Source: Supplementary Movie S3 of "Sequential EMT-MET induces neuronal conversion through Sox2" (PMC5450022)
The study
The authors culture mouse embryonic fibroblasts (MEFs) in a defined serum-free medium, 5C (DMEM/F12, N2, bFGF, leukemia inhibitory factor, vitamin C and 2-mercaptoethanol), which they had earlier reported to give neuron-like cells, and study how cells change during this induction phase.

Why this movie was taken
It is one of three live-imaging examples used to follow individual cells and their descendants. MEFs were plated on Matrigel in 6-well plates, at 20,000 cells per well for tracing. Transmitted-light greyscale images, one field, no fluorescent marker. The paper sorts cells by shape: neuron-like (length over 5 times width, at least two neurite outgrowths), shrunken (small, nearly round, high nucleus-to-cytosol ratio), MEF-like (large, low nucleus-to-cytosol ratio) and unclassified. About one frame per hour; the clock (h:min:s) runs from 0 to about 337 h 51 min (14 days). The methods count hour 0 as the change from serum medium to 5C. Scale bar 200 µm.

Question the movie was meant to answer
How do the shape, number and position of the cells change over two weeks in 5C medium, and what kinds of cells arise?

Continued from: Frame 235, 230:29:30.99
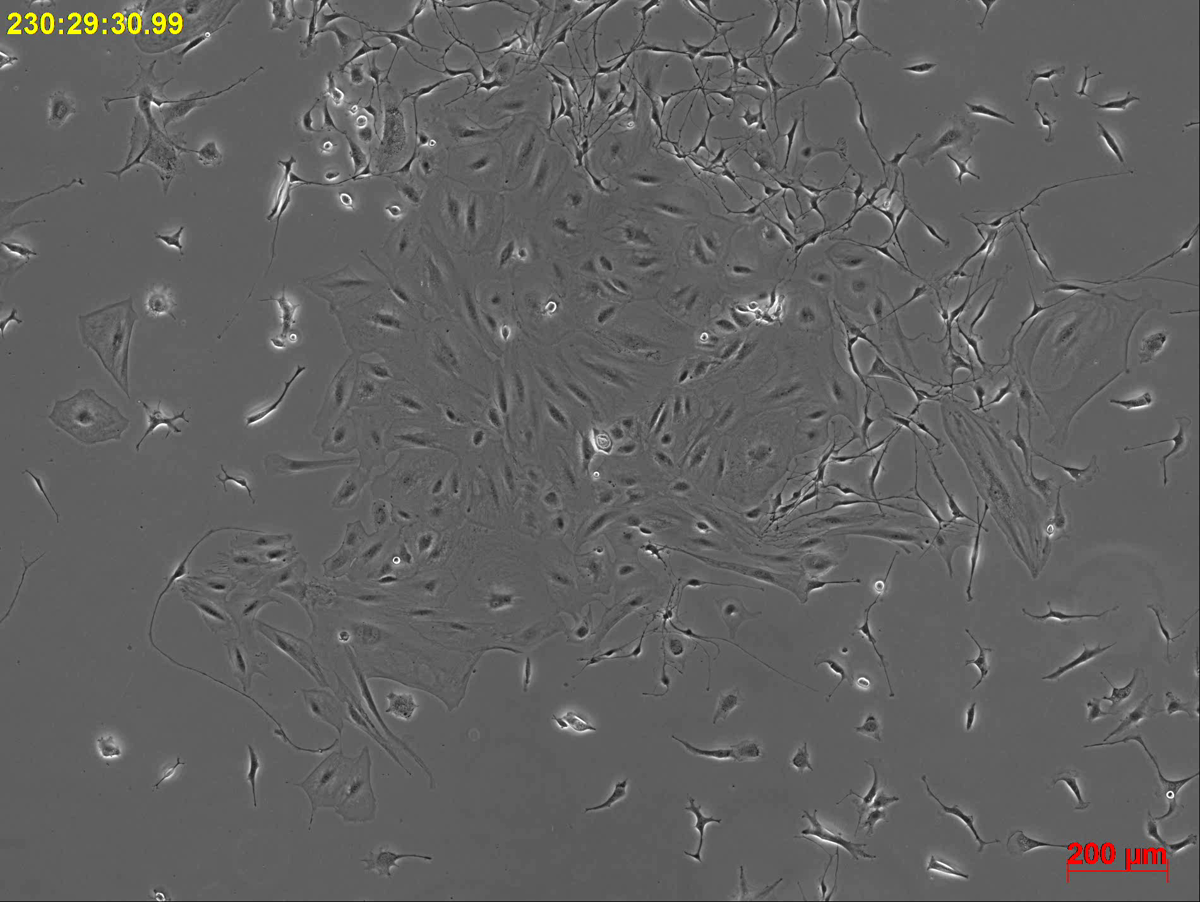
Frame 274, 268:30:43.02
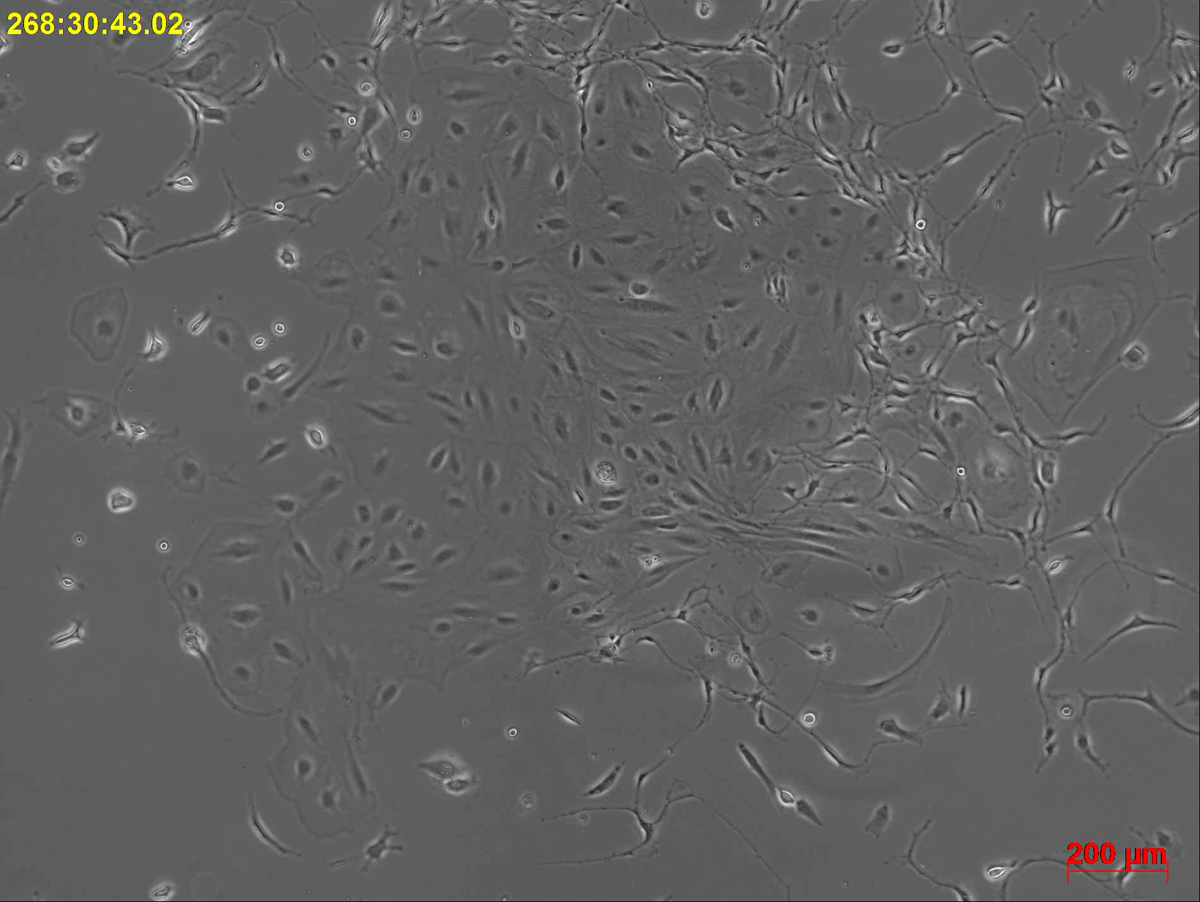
The sheet is still the dominant population: it becomes broader and paler, joining its lower-left lobe into one territory of thin cells whose edges are hard to separate. Continued division plus cell arrival remains likely. Small flat cells also appear between it and the left pair from about 250 h, perhaps by re-spreading of compact neighbours; their origin is unresolved.

The stellate cells crowd into dense cords along the sheet's upper-right edge, while those farther right form chains several hundred micrometres long. Mutual contact and traction on Matrigel probably organize such networks, which other mesenchymal and endothelial cells also make, so they need not be neuronal.

The striated flat cell changes shape as thin-armed cells close in on it. From a lens of about 400 µm it shortens between about 240 and 260 h into a rounder, domed but still spread cell with its nucleus visible. Even the most firmly attached cells can thus reshape, probably by releasing their end adhesions and relaxing their stress fibres.

At lower left, the neuron-like cell rounds up, and its 700 µm process is only about 230 µm by 268 h. A different multi-armed cell below the sheet now bears fine processes spanning roughly 500 µm.

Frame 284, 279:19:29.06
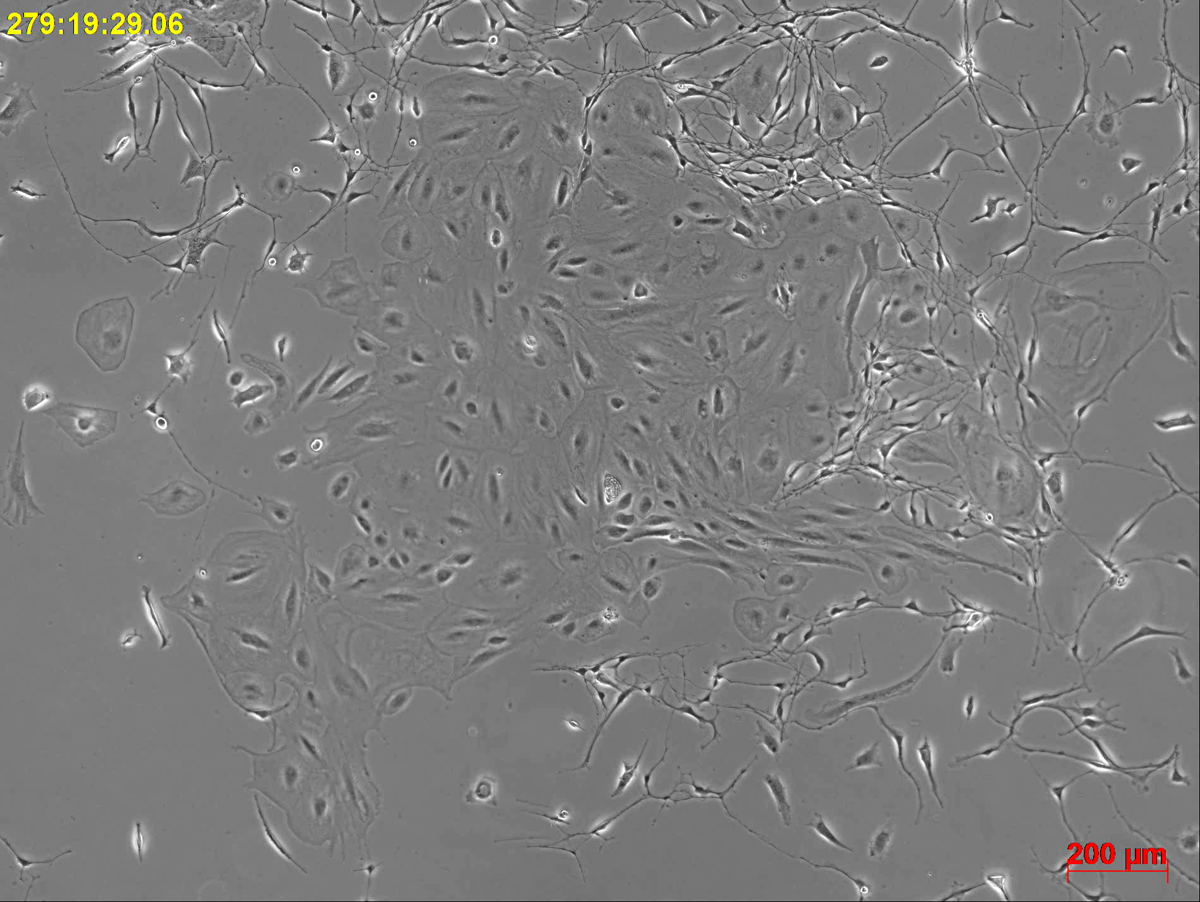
The stellate cells keep linking into a network under tension. Above the sheet and beyond its upper-right edge they extend longer, straighter strands, and by 279 h several converge on bright nodes, as expected when actomyosin traction draws mutually attached cells and matrix together. More thin-armed cells occupy the top, through division, arrival or re-spreading. The sheet changes less: its lower-left lobe fills out and its aligned lower-right spindles form a longer bundle, but the two populations stay largely segregated.

Near the left flat pair, a branched cell cord sends a fine process outward that lengthens from about 190 to over 300 µm between 271 and 279 h. Below it, another thin, beaded process, carrying a persistent round body, reaches a small flat cell at the sheet's edge. Its dynamics fit neurite-like extension, but contact with a flat cell says nothing about neuronal function.

The formerly striated cell at right stays spread, now as a broad, rounded flat cell with thin-armed cells running along its borders.

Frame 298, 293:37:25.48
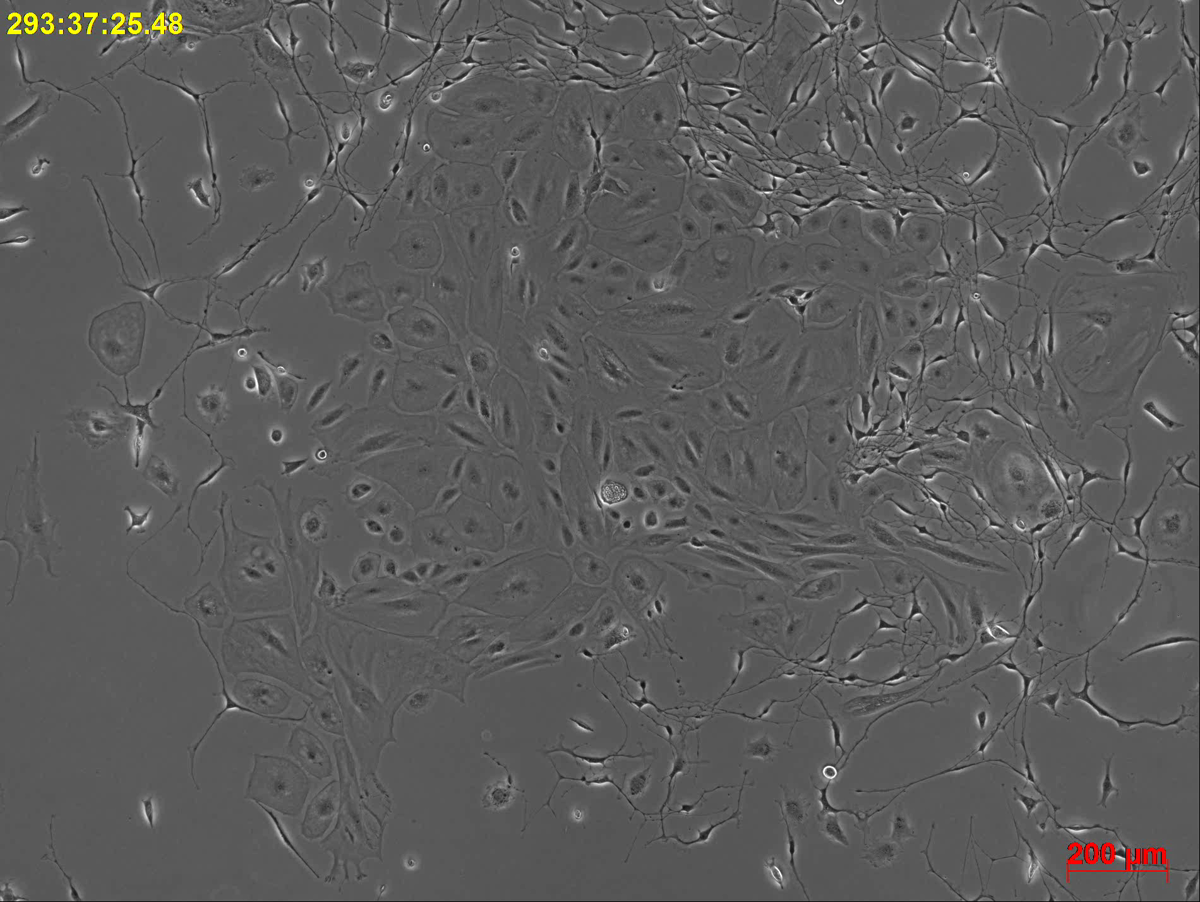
The stellate network keeps rewiring while the sheet mostly holds its ground. Near the left flat pair, the branched cord broadens into a triangular, many-armed body by about 284 h, then resolves into slender cells. Several move down past the upper flat cell, and a stellate cell reaches the lower one by 293 h, so the cord was probably several loosely joined cells. A small-bodied cell below it slides roughly 100 µm away between about 286 and 291 h while a fine, beaded process stays connected behind, as in earlier migrating neuron-like cells.

Thin-armed cells also fill in below the sheet, forming a finer mesh through migration, division or both. One bright node at lower right disperses, so I implied too lasting a pull toward it.

The sheet's lower-left cells spread flat with clearer borders, though focus may contribute. A granular, vacuole-like body above the aligned spindles enlarges and persists, suggesting a dying or debris-filled cell rather than mitosis. The right-hand domed cell is plainly broad, supporting its survival.

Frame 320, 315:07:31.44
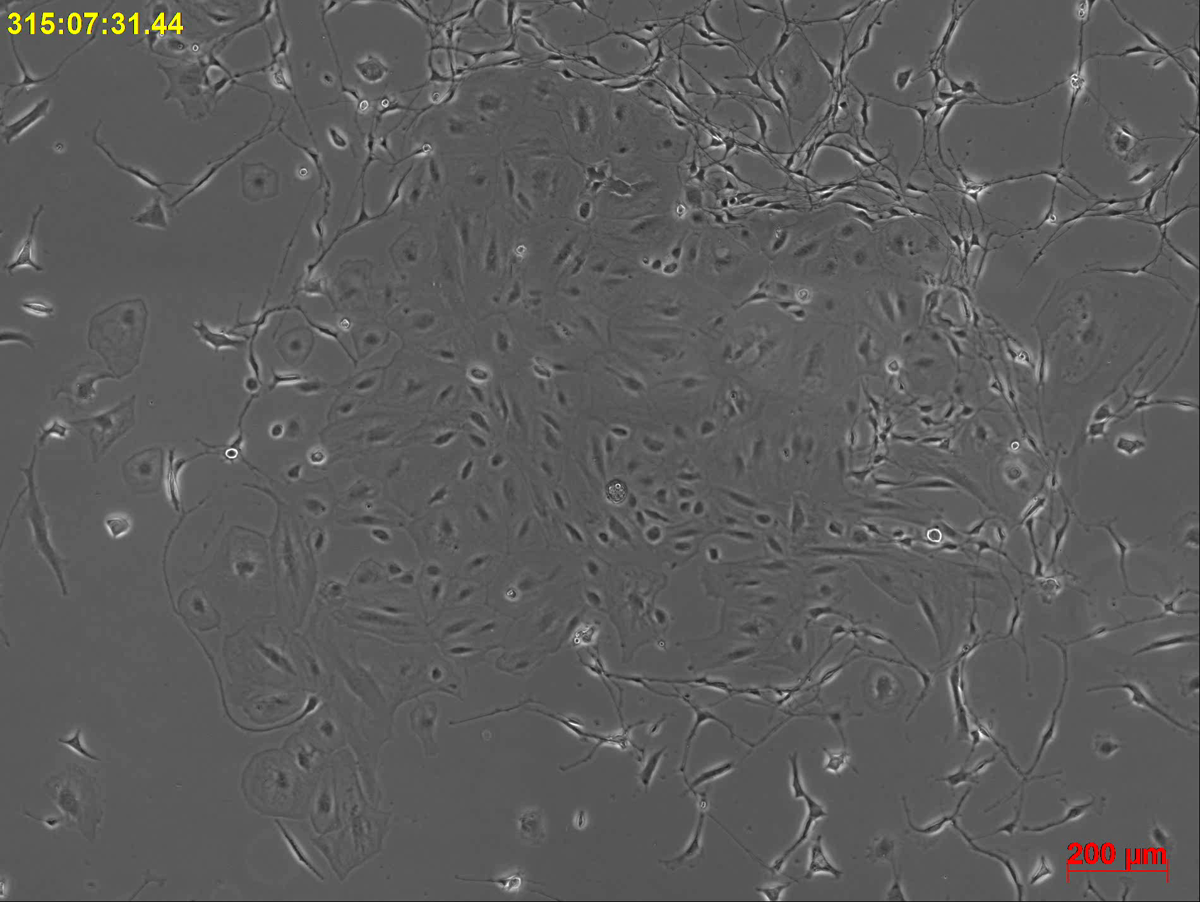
The stellate network is coarsening: many fine links give way to fewer, thicker cords with wider gaps between them. Right of the sheet, the dense mesh still spans the corridor to the large flat cell at 297 h; from about 304 h its cells draw together, and by 315 h most lie in a bundle along the sheet's margin. Traction between mutually attached cells, with strands merging or breaking, probably drives this; some cells may also leave or die. Below the sheet, the finer mesh I described similarly becomes a few thick chains, so it was transient.

The sheet stays put and fills its left side, taking in small, separate cells there. Its vacuole-like body persists, and the large right-hand flat cell remains spread.

At lower left, a thin process of several hundred micrometres now curves along the flat cells' outer edge to a small body. The edge probably guides it, but continuity with the earlier neuron-like cell is uncertain.

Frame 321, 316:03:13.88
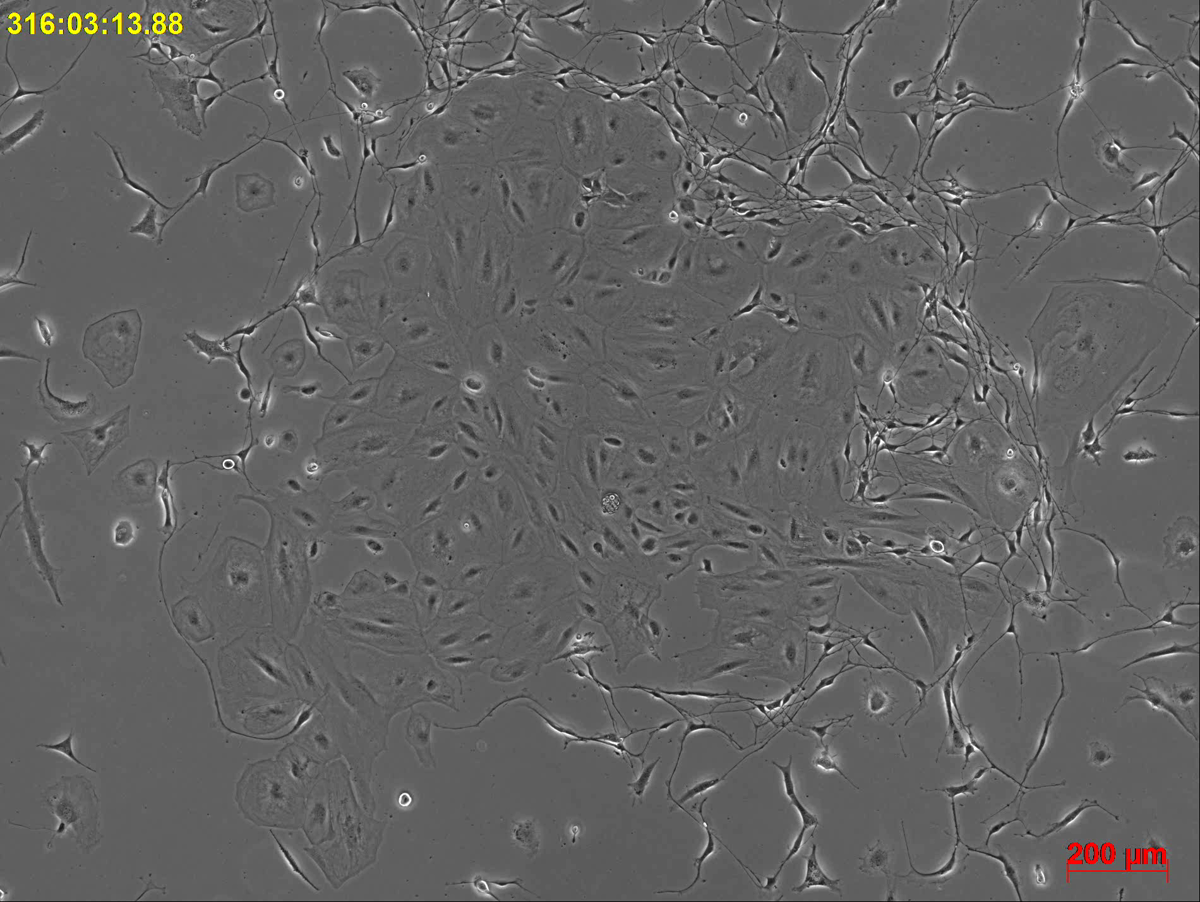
The attached populations mostly hold their positions over this hour, while the thin-armed cells keep exchanging contacts. Along the sheet's right margin, what I called a bundle resolves into separate, roughly parallel cells with fine crossing processes. Sharper focus contributes, so I probably overstated how completely the fine links had merged into cords.

On the sheet's right side, a rounded cell now has a fine process of roughly 100 µm directed toward this band, probably through renewed actin-driven protrusion, although focus may have hidden it before. A bright body beside a nearby stellate cell is gone, through detachment or re-spreading. Below the sheet, the multi-armed cell's leftward process bends and comes close to a small flat cell. Left of the sheet, one irregular cell curls into a crescent, again showing shape plasticity.

The flat cells' clearer borders are mainly optical, but the angular outline of the large right-hand cell confirms that it remains broadly spread. The long process at lower left still follows the flat cells' edge.

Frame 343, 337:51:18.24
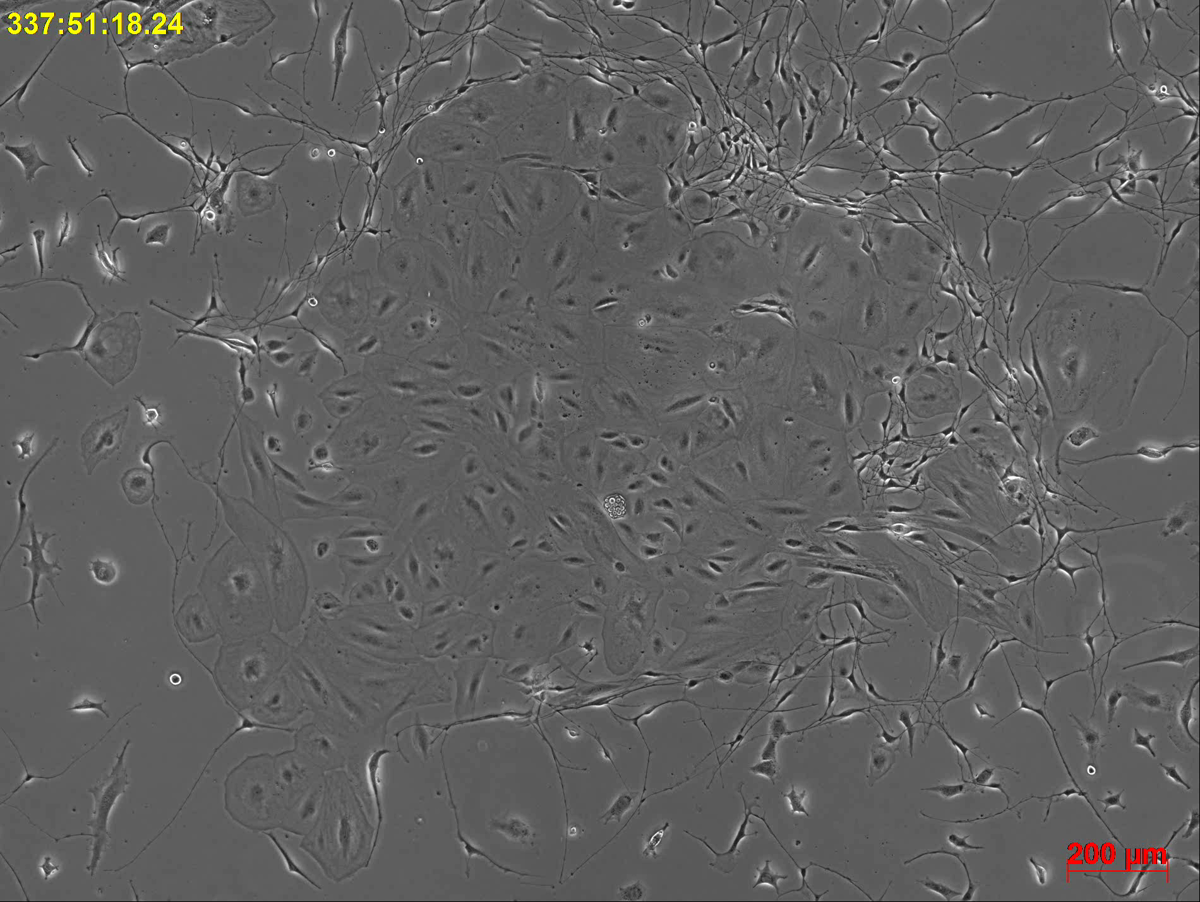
The stellate network is remodelling in both directions, so the coarsening I described at 315 h was not one-way. At the sheet's upper-right corner, thin-armed cells draw into a dense fan around a focus, and beside the small flat cell at upper left they gather by about 334 h into a bright node with radiating arms. Shared contact and actomyosin traction probably drive this. Below and right of the sheet, the thick chains break up into scattered stellate cells and finer links.

The sheet fills the notch in its lower edge and pushes elongated flat cells out at its left margin, probably by crawling as well as division. The left flat cells hold their places while thin cells meet and leave them. From a small body at their lower edge, a fine process reaches roughly 400 µm into open matrix.

After two weeks, about fifty mixed cells have become several hundred, largely segregated into a flat sheet that grew in place from a few attached cells and a motile network. Neuron-like shapes recur but are often transient. The one such pair that could be followed from the start came from a cell already slender at 0 h; for the rest, without markers or unbroken lineages, neither conversion nor pre-existing precursors can be excluded.

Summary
Mouse embryonic fibroblasts balance integrin adhesion and protrusion against actomyosin contraction. 5C removes serum, while bFGF, LIF and N2 probably sustain growth and survival. About fifty mixed cells at 0 h spread, migrated and roughly doubled by 40 h, many becoming stellate or spindle-shaped; outside one growing colony, numbers then stayed near a hundred for days. Weakly attached cells rounded up within an hour at about 53 and 101 h, then mostly re-spread within hours. The 48 h spacing matches the half-medium changes of the authors' earlier 5C protocol (PMC4696146), so reversible contraction after handling is likelier than mass death. Large flat cells mostly resisted.

Meanwhile one small group left of centre grew in place. Its two flat cells each divided at about 25–29 h, it reached about ten cells by 57–61 h and about twenty by 78 h, became a nearly continuous sheet by 150–152 h and dominated the field by 250–268 h, after which nuclei in its territory barely increased. Thin-armed cells gathered around it from about 180–190 h and formed a contractile, constantly rewiring network. The adjoining field (Supplementary Movie S1), which overlaps the top of this one, fills with the same kind of cell, so spread from there probably contributes. By 338 h the culture held several hundred cells in two largely segregated populations.

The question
The movie answers much of this. It shows increased number, altered positions and diverse shapes: compare 0, 85, 152, 268 and 338 h. Its clearest product is MEF-like: a few flat cells that divided and whose territory became the sheet, with some arrivals. Small rounded cells come and go, and neuron-like shapes by the paper's criteria appear, notably at 57–78, 126, 152 and 221–230 h. Many stellate cells fit no class neatly, and shapes often revert. One neuron-like origin can be followed: a slender two-process cell present at 0 h divided at about 33–34 h, and its two daughters grew beaded neurites of up to 500 µm by 78 h; one was lost by about 83 h and the other regrew its arms. The link is weakest at 22–23 h. This favours expansion of an already slender cell there, not conversion of a flat fibroblast in view. It does not settle the other cells, whose identities were lost in crowding, and no marker shows neuronal fate. In the earlier 5C study, removing the spinal cord before making MEFs cut TuJ-positive cells from about 40% to about 15% (PMC4696146), so both sources may contribute.

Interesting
The sheet and network stay largely separate from about 193 to 338 h, although thin cells repeatedly touch the sheet. Different cadherins, contact repulsion or stiffness could sort them. I am confident of the segregation, not its cause. Staining for E-/N-cadherin, ZO-1 and vimentin, with mixing assays after cadherin or Eph–ephrin blockade, would test this.

Sustained dense growth traces to a very few founders in serum-free medium, while most other fibroblasts barely expand. Founders with unusual proliferative capacity, or a local niche favouring division, could explain it. I am confident of the early divisions and growth in place, less so that the whole sheet is clonal, because arrivals contribute. Multicolour clonal labelling with EdU, imaged every few minutes, would separate clonal expansion from recruitment.

Some small-bodied cells move their somas 100–200 µm while retaining long processes (118–123, 226–230 and 286–291 h), and the slender early cell both migrated this way and divided. This resembles a migrating, dividing precursor more than a postmitotic neuron, but fibroblasts can also migrate with long tails; my confidence in neuronal identity is low. Live nuclear and centrosome labels, dynein or myosin II inhibition, and Sox2/Nestin and then Tuj1/doublecortin staining of the tracked cells would discriminate.

